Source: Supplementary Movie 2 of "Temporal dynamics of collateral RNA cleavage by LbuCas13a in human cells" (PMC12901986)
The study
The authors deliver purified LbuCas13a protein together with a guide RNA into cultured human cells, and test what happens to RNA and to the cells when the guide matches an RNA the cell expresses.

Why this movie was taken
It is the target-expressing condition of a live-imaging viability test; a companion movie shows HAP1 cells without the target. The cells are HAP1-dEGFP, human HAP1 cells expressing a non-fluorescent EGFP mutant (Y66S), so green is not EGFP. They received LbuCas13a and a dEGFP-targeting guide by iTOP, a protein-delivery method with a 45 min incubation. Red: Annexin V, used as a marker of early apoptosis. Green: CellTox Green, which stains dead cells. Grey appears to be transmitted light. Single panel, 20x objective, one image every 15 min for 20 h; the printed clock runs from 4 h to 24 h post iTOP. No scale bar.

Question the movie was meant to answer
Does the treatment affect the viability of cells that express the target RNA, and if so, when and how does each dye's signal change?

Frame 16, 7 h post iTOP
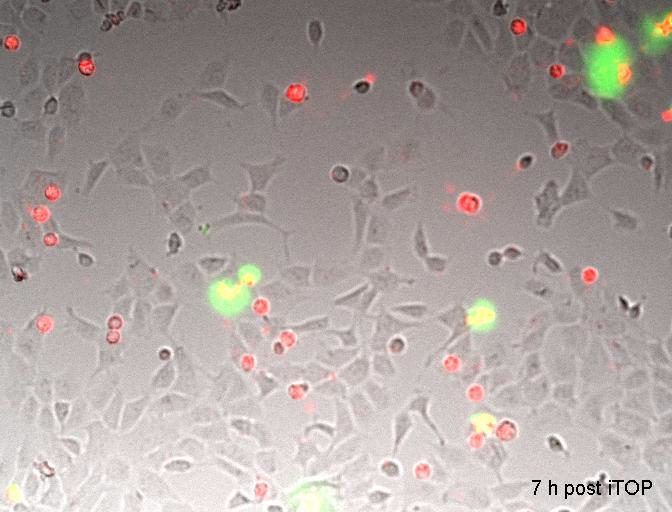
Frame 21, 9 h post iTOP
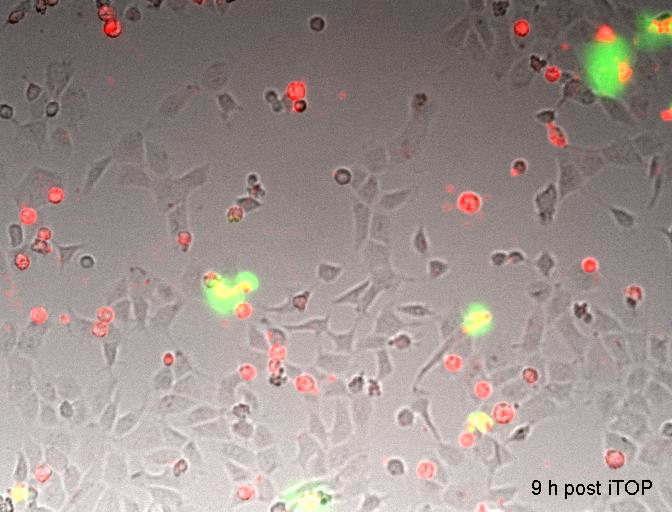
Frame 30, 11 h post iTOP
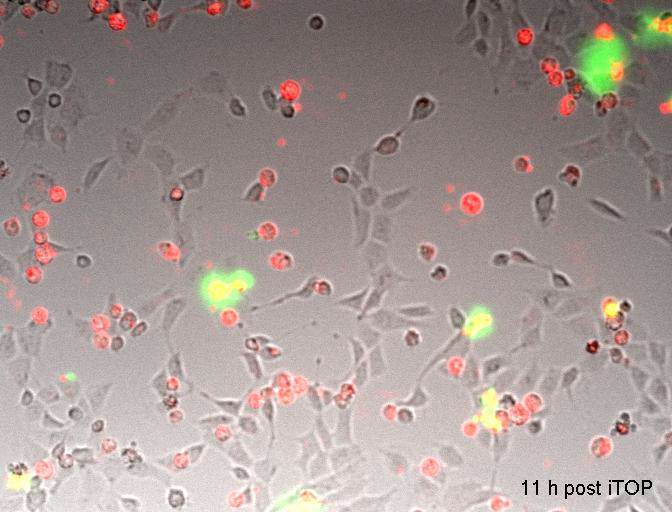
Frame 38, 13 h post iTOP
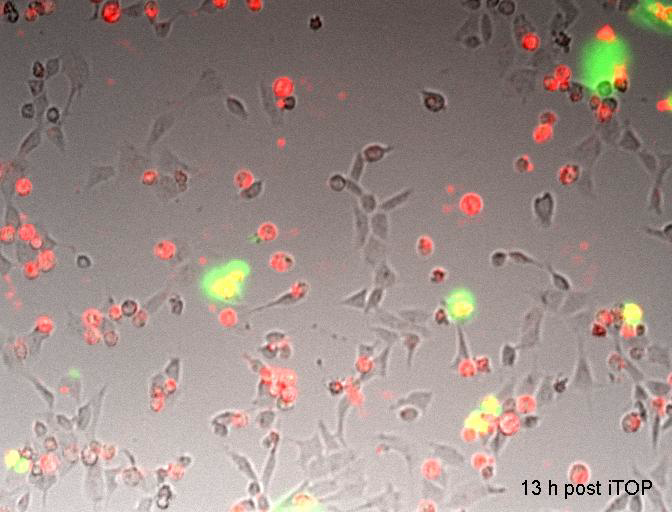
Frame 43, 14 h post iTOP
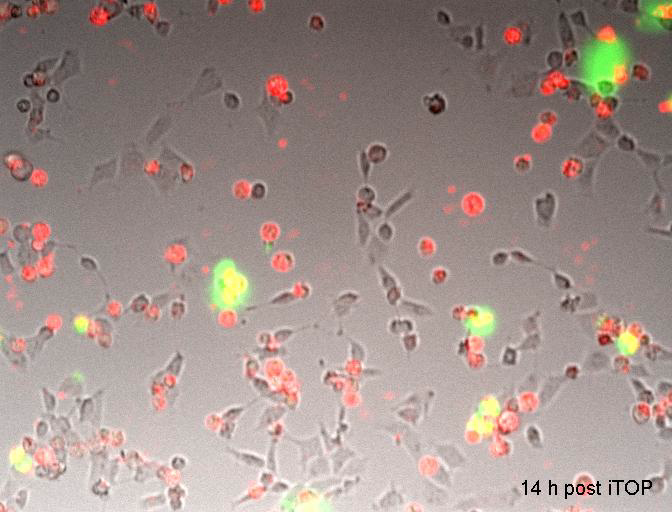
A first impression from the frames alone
A rounded, tethered cell stays negative for both dyes for most of the movie. Frames show a tapered cell near 7 h that is a small, smooth round body by about 8-9 h. It briefly draws out with a long process near 13.5-14 h, then stays round, unlabelled and anchored by a thread until 24 h while neighbours expose phosphatidylserine. From established knowledge, apoptotic rounding is usually followed by Annexin V within hours, and normal mitosis lasts about an hour. Inference: rounding may be separable from apoptosis after Cas13a activation, for example through loss of short-lived adhesion proteins, a quiescent low-synthesis state, or prolonged mitotic arrest. Death without phosphatidylserine exposure or rupture is less likely but open.

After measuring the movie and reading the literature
A rounded cell stays dye-negative for 16 hours
In a culture treated with an RNA-cutting enzyme, two of 17 round unlabelled cells picked out at about 9 h stayed round and free of both death dyes to 24 h, so rounding and dye labelling can be far apart in time, but round unlabelled cells lasting 6 to 7.5 h or more also occur without the target.

What is missing comes first: no marker shows that the cell is alive, raw dye channels are unavailable, and the control does not show that this behaviour depends on the target RNA.

What is seen is clear. A flat cell left of centre retracts at frames 12-16, about 7 to 8 h after delivery, and is a small round body by frame 17-18. It keeps its place to 24 h. I followed it in every frame from 13, with under one pixel of drift. Its red signal is 0.37 ± 1.08 grey levels against 0.22 ± 1.18 in blank patches, and green is also at background. The same measure detects a dim debris speck (10.5) and a neighbour turning Annexin V positive (above 40).

The cell elongates at frames 43-45 and again at 53, along a thread to the cluster below. It was therefore probably alive to about 17 h. After that it barely changes, and image texture could not separate living from dead cells.

Of 17 round unlabelled detections at frame 20, two stay round and unlabelled to the end: this cell and one at upper left. An isolated third cell rounds at frame 17, shrinks at frame 37 and turns red by frame 40, so rounding came 5-6 h before Annexin V.

The control weakens the link to Cas13a. One no-target cell is round and unlabelled for at least 7.5 h, and another for almost 6 h before turning red. Runs of 4 h or more make up 20 of 91 round tracks with target and 4 of 22 without; runs of 8 h or more, 2 of 91 and 0 of 22. The target movie simply has more round cells. Tracking breaks make these fractions rough.

The most likely reading is unsynchronised loss of adhesion with late or absent labelling. Ordinary weak attachment is a strong rival, since adhesion loss alone rounds living cells and leaves fibres (PMC10165398). Mitotic arrest is unlikely: three control divisions are round for about an hour. Death without lipid exposure after 17 h stays open.

The paper mentions rounding at a day and plots only dye-positive counts (Fig. 3); its Fig. 4 shows that one round leaves many target cells. The nearest known result is RfxCas13d collateral loss slowing growth without killing (PMC10049998). What remains new is a two-cell record. Scoring round dye-negative cells at all positions in both lines, then replating them with caspase and nascent-protein markers, would settle it.

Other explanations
1. Ordinary weak attachment or handling stress, not caused by Cas13a (0.3, raised after the control check). For: control cells round and negative for 7.5 h or more and 5.75 h or more; equal fractions per track; adhesion loss alone rounds viable interphase cells and leaves retraction fibres (PMC10165398). Against: none of 15 h or more in the one control field, but 2 of 91 against 0 of 22 cannot exclude chance.
2. Death without phosphatidylserine exposure or rupture, or an inert remnant after about frame 55 (0.13). For: small compact body, almost still after frame 57. Against: no blebs, steady outline, elongation at 43-45 and 53. Frame-to-frame texture correlation (cell 0.92-0.94, two red cells 0.97-0.98, one yellow dead cell 0.90) does not decide it.
3. Prolonged mitotic arrest (0.04). Against: three control cells that round and divide do so within about 1 h; the focal body, 136-166 px, is smaller than short-lived round control tracks (median 215-233 px) and puts out a process. Short-lived main tracks are also smaller (162-175 px), which weakens the size argument.
4. Artefact: replacement, drift, clipped red, repeats (0.03). Against: checks.

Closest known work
Nearest, opened: PMC10049998. RfxCas13d collateral cleavage in HEK293T slows proliferation without significant death or apoptosis. Same: collateral RNA loss separable from death. Different: enzyme, plasmid delivery, cell type, bulk assays; no rounding in the passages read.
PMC10165398 (opened): HeLa cells losing adhesion round actively, leave retraction fibres, remain viable and can respread. Same shape change and fibres; different cause (Accutase) and time (minutes).
PMC12901986 (source, opened): same cells; rounding and dye counts in bulk.
PMC5261025 (opened): live Annexin V imaging including cycloheximide; time-dependent population labelling, no long round negative cell in the passages read.
Abstract only: PMC1368985 (cycloheximide rounds Dictyostelium amoebae), PMC9893547, PMC11042736.
Left as new: only the single-cell record of 2 cells round and negative for about 15-16 h in this setting.

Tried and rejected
Target specificity: not supported, since long-lasting fractions per track are alike in both movies. Texture correlation as a live/dead test: not informative. Lag from rounding to red across the population: not claimed, as only 10 of 91 tracks were followed to red (threshold 10). The 7.25 h track at y 260, x 502 is a joined pair that leaves the spot. The round cell at y 169, x 333 carries red at its edge. Reversible rounding: a cell at y 420, x 404 is round at frames 20-32 and later reshapes and elongates, but it gains faint red and touches red cells, so it is not a clean case. The control track at y 162, x 291 is a faint flat patch and not a clear round cell. A first blank-patch comparison in a check lacked local background subtraction and was replaced by a check.

